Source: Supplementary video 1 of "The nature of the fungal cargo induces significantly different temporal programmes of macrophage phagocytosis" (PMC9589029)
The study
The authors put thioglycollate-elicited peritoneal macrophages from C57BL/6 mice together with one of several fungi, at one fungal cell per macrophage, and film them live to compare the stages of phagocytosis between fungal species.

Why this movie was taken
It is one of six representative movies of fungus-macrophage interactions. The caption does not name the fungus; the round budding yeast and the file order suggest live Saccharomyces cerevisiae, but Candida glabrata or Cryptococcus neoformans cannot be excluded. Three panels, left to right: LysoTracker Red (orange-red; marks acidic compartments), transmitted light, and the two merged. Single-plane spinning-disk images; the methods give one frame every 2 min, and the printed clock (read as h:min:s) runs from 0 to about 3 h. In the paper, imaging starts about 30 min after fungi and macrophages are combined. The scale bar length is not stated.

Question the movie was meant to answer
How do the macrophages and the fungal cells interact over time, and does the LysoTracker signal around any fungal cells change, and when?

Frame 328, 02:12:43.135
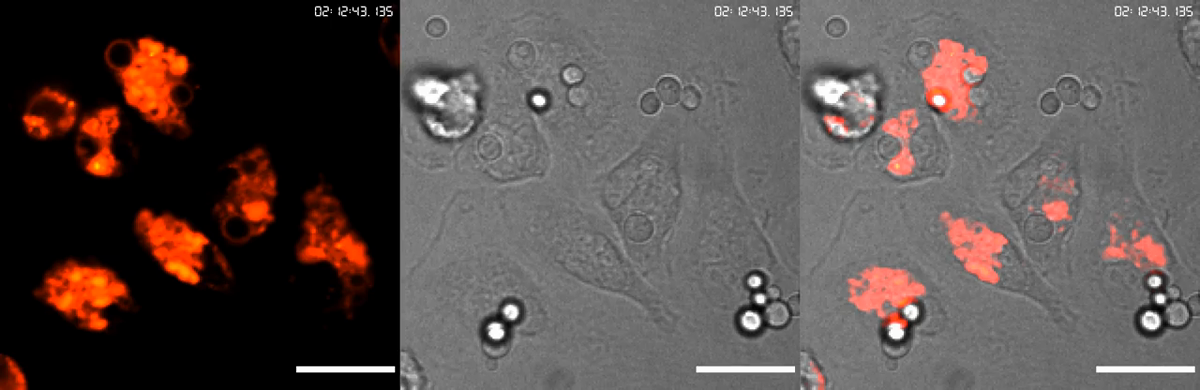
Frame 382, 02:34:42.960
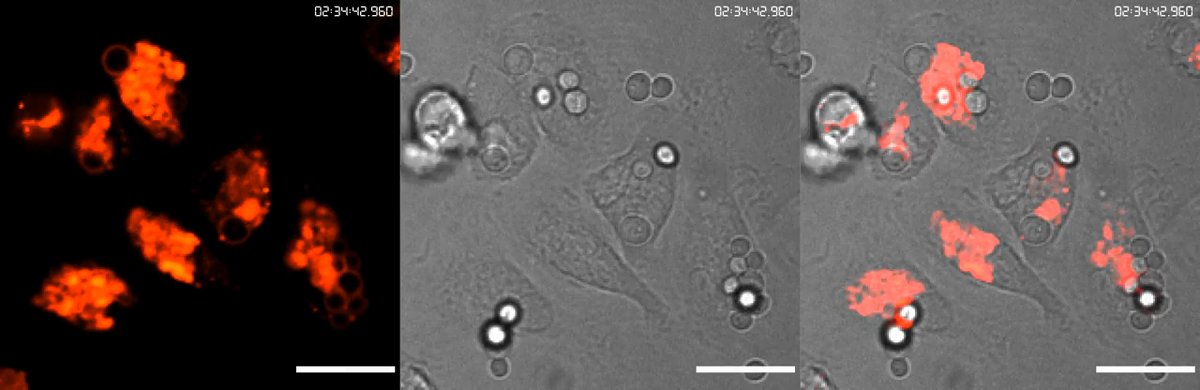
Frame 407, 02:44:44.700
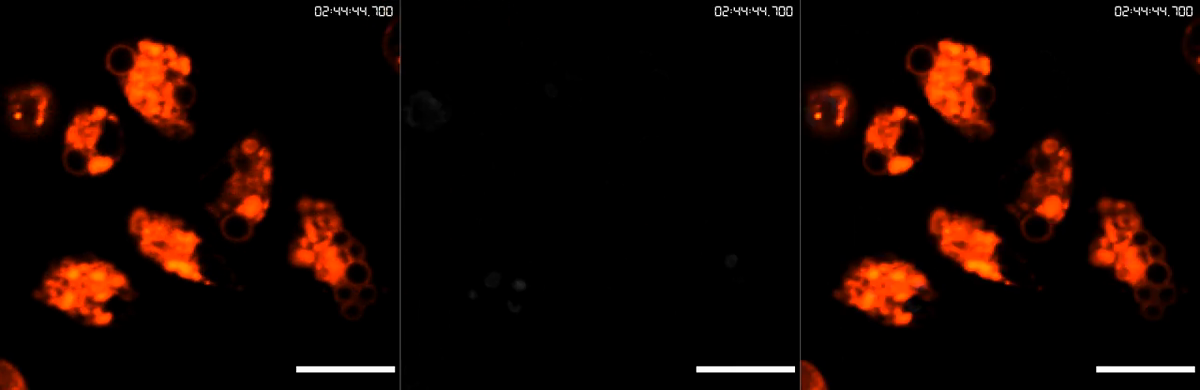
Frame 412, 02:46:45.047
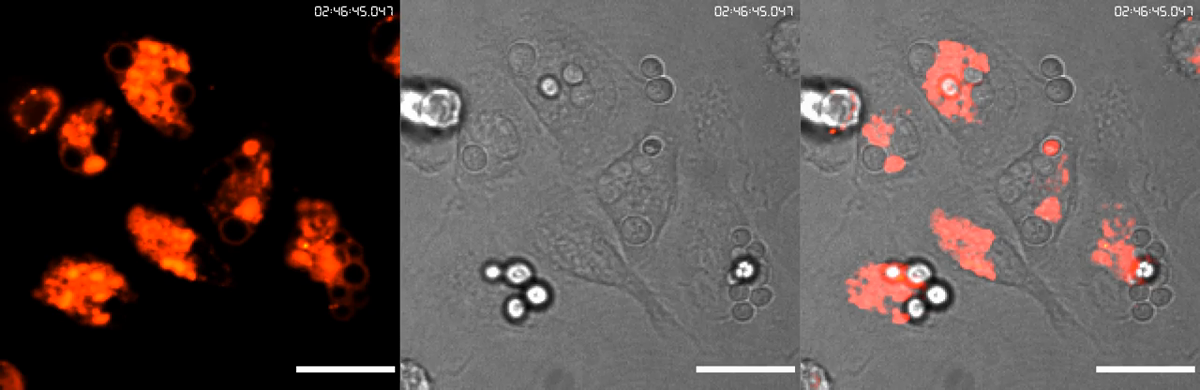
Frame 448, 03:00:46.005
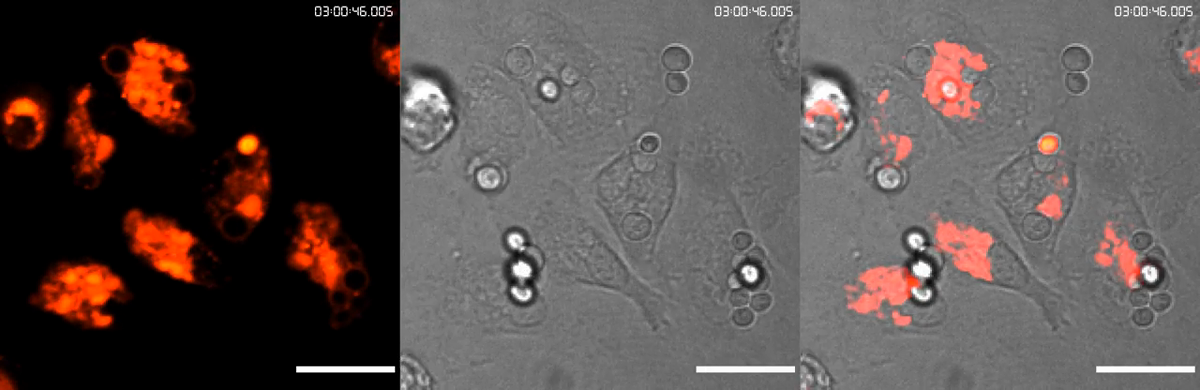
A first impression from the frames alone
The filled yeast keeps brightening for about 14 min and ends brighter than the acidic compartments of its own macrophage. Seen: after filling, the disk goes on gaining LysoTracker and by 3 h outshines the cell's large acidic compartment, which looks steady. Established: LysoTracker is a weak base, so simple acid trapping in a leaky yeast should level off near the value set by the surrounding phagosome. Inference: the overshoot may mean the cationic dye binds exposed yeast contents such as nucleic acids or polyphosphate, so this brightness may not report pH. Alternatives are a very acidic phagolysosome, or the larger solid volume of dye in the plane.

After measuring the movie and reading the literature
Yeast inside macrophage overfills with acid-seeking dye
One yeast inside a macrophage abruptly fills with an acid-seeking dye, probably because it is dying, and within about 16 minutes becomes twice as bright as its host's own large acidic compartment; why it overshoots is untested.

What could not be tested comes first: no movie includes neutralisation, a viability dye or permeabilised yeast, so the cause of the extra brightness is open.

What is seen is sound. One yeast at the tip of the central macrophage is dark with a faint rim until about 2 h 42 min, then fills with LysoTracker between two consecutive time points and looks darker and sharper in transmitted light. In the unclipped green channel it rises from 39 to 180 over the remaining 16 min while its macrophage's large acidic compartment stays at 78-89, ending 2.16 times as bright. Area is constant, and bleaching, clipping and held frames do not explain the rise. Against the brightest host spots in other cells the lead is only 1.2-1.3 times, and all ratios assume a linear display.

It repeats clearly in one of five other movies. In movie 3 three yeasts fill with the same optical change; a fourth, bright at the last time point only and without a visible optical change, is uncertain. Counting the main yeast, 4 of 4 clear cases exceed nearby host signal (98th or 99th percentile), but only 2 of 4 exceed the brightest spot in their field. One, followed for 24 min, rises for about 18 min and then fluctuates between 89 and 126. Movie 2 is only a possible case; movies 4 to 6 were sampled and showed none.

The filling itself is a known kind of event. The same group reported that C. albicans in macrophages become permeable to LysoTracker when their refractive index changes, growth stops and GFP is lost, and used this as a marker of death (PMC11482207). The passages read in the source paper score only the halo and say that intensity was not quantified; Fig 8 is compatible with killing. New here are the round-yeast examples, the brightening curve and the excess over host compartments.

The first reader inferred binding to yeast contents. A rise that overshoots and then levels off fits it, but equally fits trapping in a very acidic phagosome, and a solid body filling the optical section would add to it. The main movie ends before any plateau, host compartments vary twofold, and the faint halo before filling is too blurred to set the phagosome's level. I put binding at 35%, trapping at 35% and geometry at 25%. A bafilomycin or ammonium chloride wash after filling, and staining of heat-killed yeast at neutral pH, would decide. Until then brightness inside a filled yeast should be read with caution.

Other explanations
1. Acid trapping in a yeast within a phagosome more acidic than the chosen compartment, about 35%, not distinguishable from binding here. For: host compartments in the same movie vary about twofold, so the comparison compartment is no ceiling; D3 and D4 do not exceed the brightest spot in their field. Against: the yeast's own halo before filling is faint (red 54-78), but thin halos are diluted by blur.
2. Geometry, about 25% as the main cause: a solid body fills the optical section, host vesicles do not. For: single plane; may give much of a twofold excess. Against: the disk rises 4.6-fold at constant area, but that shows filling, not why the end level is higher.
3. Focus, bleaching, clipping or held frames, under 5% for the rise: own compartment falls about 5%, green unclipped, held frames collapsed. A non-linear display could change the ratio, not the order.
4. Vacuole of a live yeast or an overlying lysosome, about 5% for the main yeast. Against: dye fills the whole outline with an optical change. It is a real possibility for D2 in movie 3.

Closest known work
PMC11482207 (passages opened; figures not seen): same group and dye; internalised C. albicans become permeable to LysoTracker with refractive-index change, growth arrest and GFP loss, used as a proxy for death. Same: sudden filling with an optical change. Left as new: the filling in round yeasts in these movies, the brightening curve and the excess over host compartments, none of which appear in the passages read.
PMC4006850 (abstract only): viable C. glabrata in poorly acidified phagosomes, heat-killed in acidified ones; about the phagosome.
PMC4238376 (abstract only): live video of Candida phagocytosis; no filling in the part shown.
PMC11050866 (abstract only): phagosomal acidity and membrane permeability in Cryptococcus time-lapse; a different readout as far as shown.
One search for LysoTracker binding to dead cells, nucleic acid or polyphosphate gave no match; that is a thin search.

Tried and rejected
Clipping: green used because red saturates. Held frames collapsed. Bleaching and drift: own compartment nearly flat, disk tracked. Disk growth: area constant. Plateau in the main movie: not resolved. Shrinkage: ring radius about 10.5-11 px before and 10-10.5 after, within error, not claimed; two of twelve ring fits failed (radius 5).
Limits of the movie-3 numbers: D1 and D3 traces before filling follow neighbouring host signal; D1 has three filled time points, D3 two, D2 one; host medians use only pixels above green 50; host p98 for D4 at the last point (148) is contaminated by D3 next to it, and for D3 at some points by D4, so D4 was compared at its peak. D5 and the top-left spot are steady and not identified as yeasts. D4 dips to 89 at frame 446.

